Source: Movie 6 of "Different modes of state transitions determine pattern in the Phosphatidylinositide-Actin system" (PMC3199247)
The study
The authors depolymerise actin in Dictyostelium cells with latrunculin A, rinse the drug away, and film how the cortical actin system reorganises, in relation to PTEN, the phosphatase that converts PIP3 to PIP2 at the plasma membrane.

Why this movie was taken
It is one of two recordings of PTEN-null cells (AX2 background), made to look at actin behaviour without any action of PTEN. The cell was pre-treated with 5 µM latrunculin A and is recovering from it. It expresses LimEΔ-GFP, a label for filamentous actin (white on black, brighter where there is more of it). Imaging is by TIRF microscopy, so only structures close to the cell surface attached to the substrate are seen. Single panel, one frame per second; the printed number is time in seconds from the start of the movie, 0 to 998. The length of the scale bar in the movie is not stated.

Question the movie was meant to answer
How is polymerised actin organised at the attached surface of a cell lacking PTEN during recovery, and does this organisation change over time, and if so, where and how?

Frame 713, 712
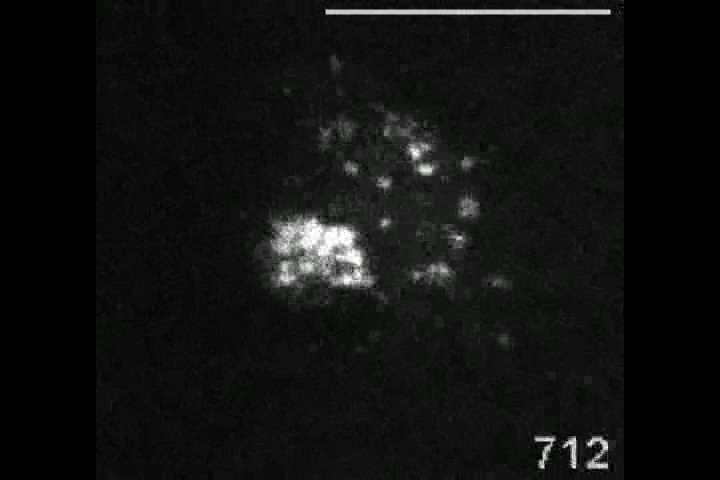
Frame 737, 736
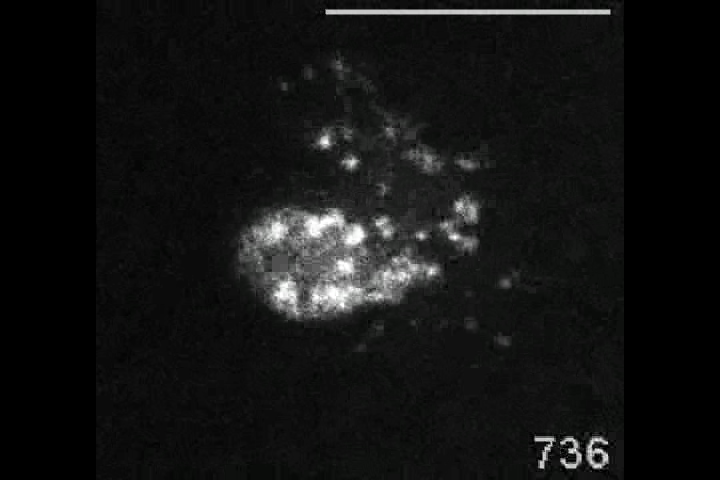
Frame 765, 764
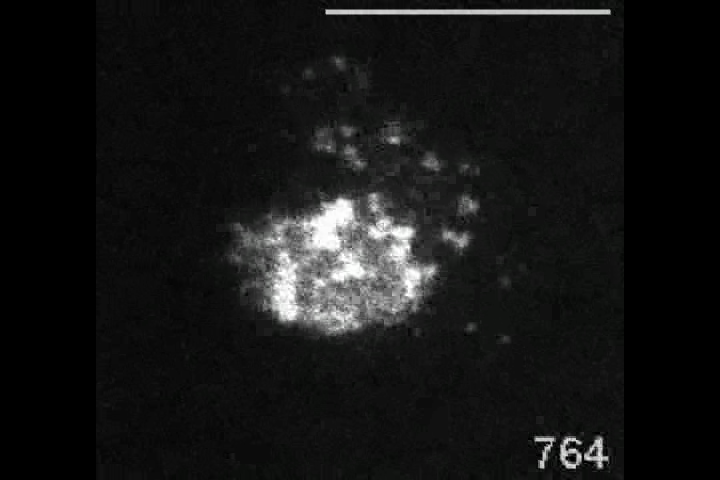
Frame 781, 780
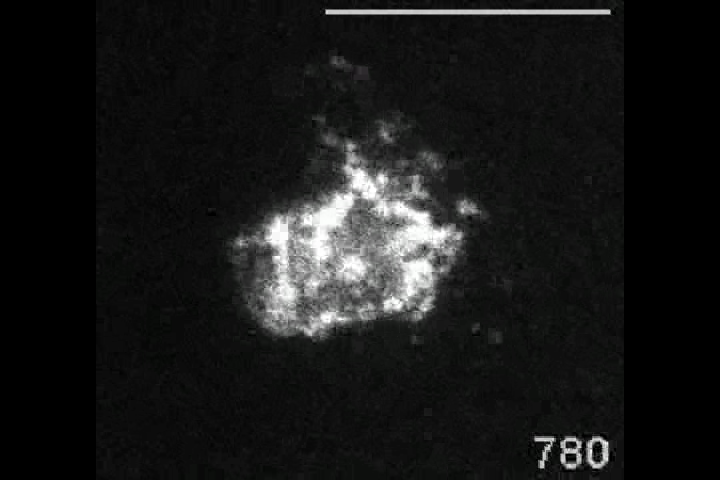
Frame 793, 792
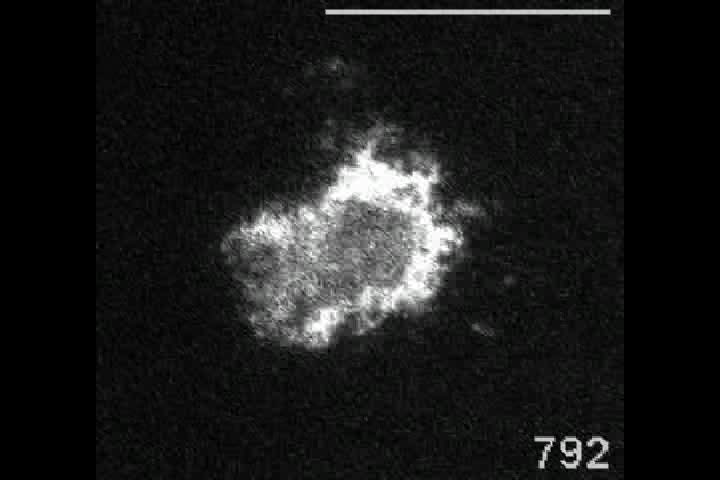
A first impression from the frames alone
The actin-poor centre opens over the place where the wave was born and later resembles the earlier domain outline, like a delayed echo. Seen: the single dark centre at 860 s lies almost on the site of the C-shaped or filled domain at 684-712 s. It then extends toward the upper right, as the front had done earlier, and by 998 s it covers roughly the ground the domain held around 764-790 s. Inference: each piece of cortex may stay actin-rich for a similar time after the front passes (very roughly 150-200 s) and then switch off, so the centre is a trailing edge with memory of activation time. An early dark area in the left lobe shows the delay is not perfectly uniform.

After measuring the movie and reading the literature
Actin hole opens at birthplace, not delayed echo
In one recorded cell an actin-poor hole opened over the spot where the actin wave had started, but the clearing did not follow the wave at a fixed delay, and in the other waves examined the hole opened away from the start, so a memory of the starting point or of activation time is not supported as a rule.

Limits first. Birth site and final centre almost coincide in this cell, only one other PTEN-null movie exists, its cell shifts, and no second label shows whether the membrane stays in contact. Cause is untested.

A PTEN-null Dictyostelium cell recovering from latrunculin starts one actin wave at the lower left of its contact area. The wave fills and spreads; later the middle loses actin. The first reader proposed a delayed echo: each piece of cortex switches off a similar time after the front passes.

The position is real. The birth centroid at 684 s is (233,213), and at 840-860 s the darkest interior point is 4-6 px away, nearer than the domain centroid at 25-28 px. Birth distance remains the better predictor of darkness than centroid distance throughout, and matches or beats rim distance until about 976 s. I had expected a simple rim or centre rule to explain this cell; it does not do so fully.

The timing rule fails. Delays are broad (median 105 s, IQR 64-144) and clearing advances only 0.50 s per second of arrival, with the caveat that the movie's end cuts off long delays. An age effect given depth exists at onset (-0.38 to -0.57 at 800-840 s), partly because the new front is bright. It disappears when birth, depth and centre are considered together (-0.01 to +0.37). The final hole resembles a zone more than 70 px inside the rim (overlap 0.73) better than any earlier domain (0.61 at best).

The birth-site link does not repeat: 1 of 3 PTEN-null wave episodes. In Movie 5 the wave of 608 s began at one edge, but its hole first appeared 2-14 px from the domain centroid and 49-56 px from birth. In that movie's earlier episode the hole was about 155 px from the earlier wave position, though that wave was a remnant, and sat in an old split-off lobe instead of the merged domain's centre. In Movie 4, with PTEN, four of five cycles had the hole 4-9 px from the centroid and 14-28 px from the retracted core; the fifth had no clear hole. So a near-centroid hole holds in 5 of 8 episodes, not in all.

The paper already reports central disassembly into a toroid, with and without PTEN (Figures 5 and 4), and shows this movie only to 727/728 s. A model of PTEN-deficient cells has actin falling at the initiation site through Arp2/3 depletion.

Conclusion: the event is the known toroid formation, its site varying between waves (about 60%). The birthplace coincidence is seen in one wave; the delayed echo is not supported.

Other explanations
1. Fixed-delay switch-off (the reader's reading), about 10%. For: arrival-clearing rho 0.58; age given depth -0.38 to -0.57 at 800-840 s in Movie 6 and -0.31 to -0.54 at 740-800 s in Movie 5. Against: slope 0.50, wide delays, incomplete clearing of old areas, and the age effect vanishes when birth and centre are included. The early effect also includes the trivially bright new front.
2. Birth-site effect not reducible to age (for example local depletion around nucleation), about 15%. For: strongest single predictor in Movie 6 up to 960 s. Against: 0 of 2 episodes in Movie 5; its first episode has the wave at (187,378) at 50 s and the hole at (143,229) at 270 s, about 155 px apart, though that wave was a remnant of an earlier one and not a fresh nucleation.
3. Local-lobe centre or partial age gate followed by rim-distance control, about 10%. For: Movie 5 hole in the old split-off lobe; two patches in Movie 6's lobes. Against: no independent late age effect.
4. Membrane lifting out of the TIRF field, about 5%. Cannot be tested with one label; small spots visible inside the hole argue against full detachment.
5. Bleaching or display scaling, under 3%: ring remains bright, background 9.0-11.8.

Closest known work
PMC3199247 (source, opened): same central actin loss, with and without PTEN; does not test arrival time or birth site.
PMC3669376 (Khamviwath, Hu, Othmer 2013; opened), nearest outside paper: a model of PTEN-deficient Dictyostelium in which the dense actin 'at the initiation site of the wave decreases' through local Arp2/3 depletion, 'which explains the decay of the wave backs'. Same: loss begins at the initiation site and follows behind the front. Differs: simulation, decay as part of front separation, no hole-versus-birth measurement in a cell. Left as new: only the measured coincidence in one cell, which did not repeat.
PMC2851664 (Gerisch 2010; passages opened): mentions toroid-like actin and PIP3 patterns in large cells; no timing.
PMC2907310 (opened in part): bistability without space.
PMC10332813 (opened in part): cites Gerhardt et al. 2014 on a length scale of the excited state in giant cells; that paper was not found by search and not opened, so a lead only.

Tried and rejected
First birth estimate in Movie 6 merged unrelated patches and gave a false site (196,294); replaced by seed tracking. A run stopped on an empty Movie 5 domain, redone. Movie 5's first episode gave unstable hole masks, so it is scored by darkest-point position only. My earlier claim that rim distance carries Movie 6 was based on age and depth alone and was withdrawn after adding birth and centroid. Frame shift: Movie 5's cell outline centroid moves from (191,269) at 600 s to (244,217) at 760 s, as far as the hole-birth separation; carrying the birth site along with it would place it further from the hole, near (348,143), so the shift does not rescue the echo, but it weakens that age test. Not runnable here: more fresh nucleations in PTEN-null cells, a membrane label for contact, drug or reporter tests of cause.

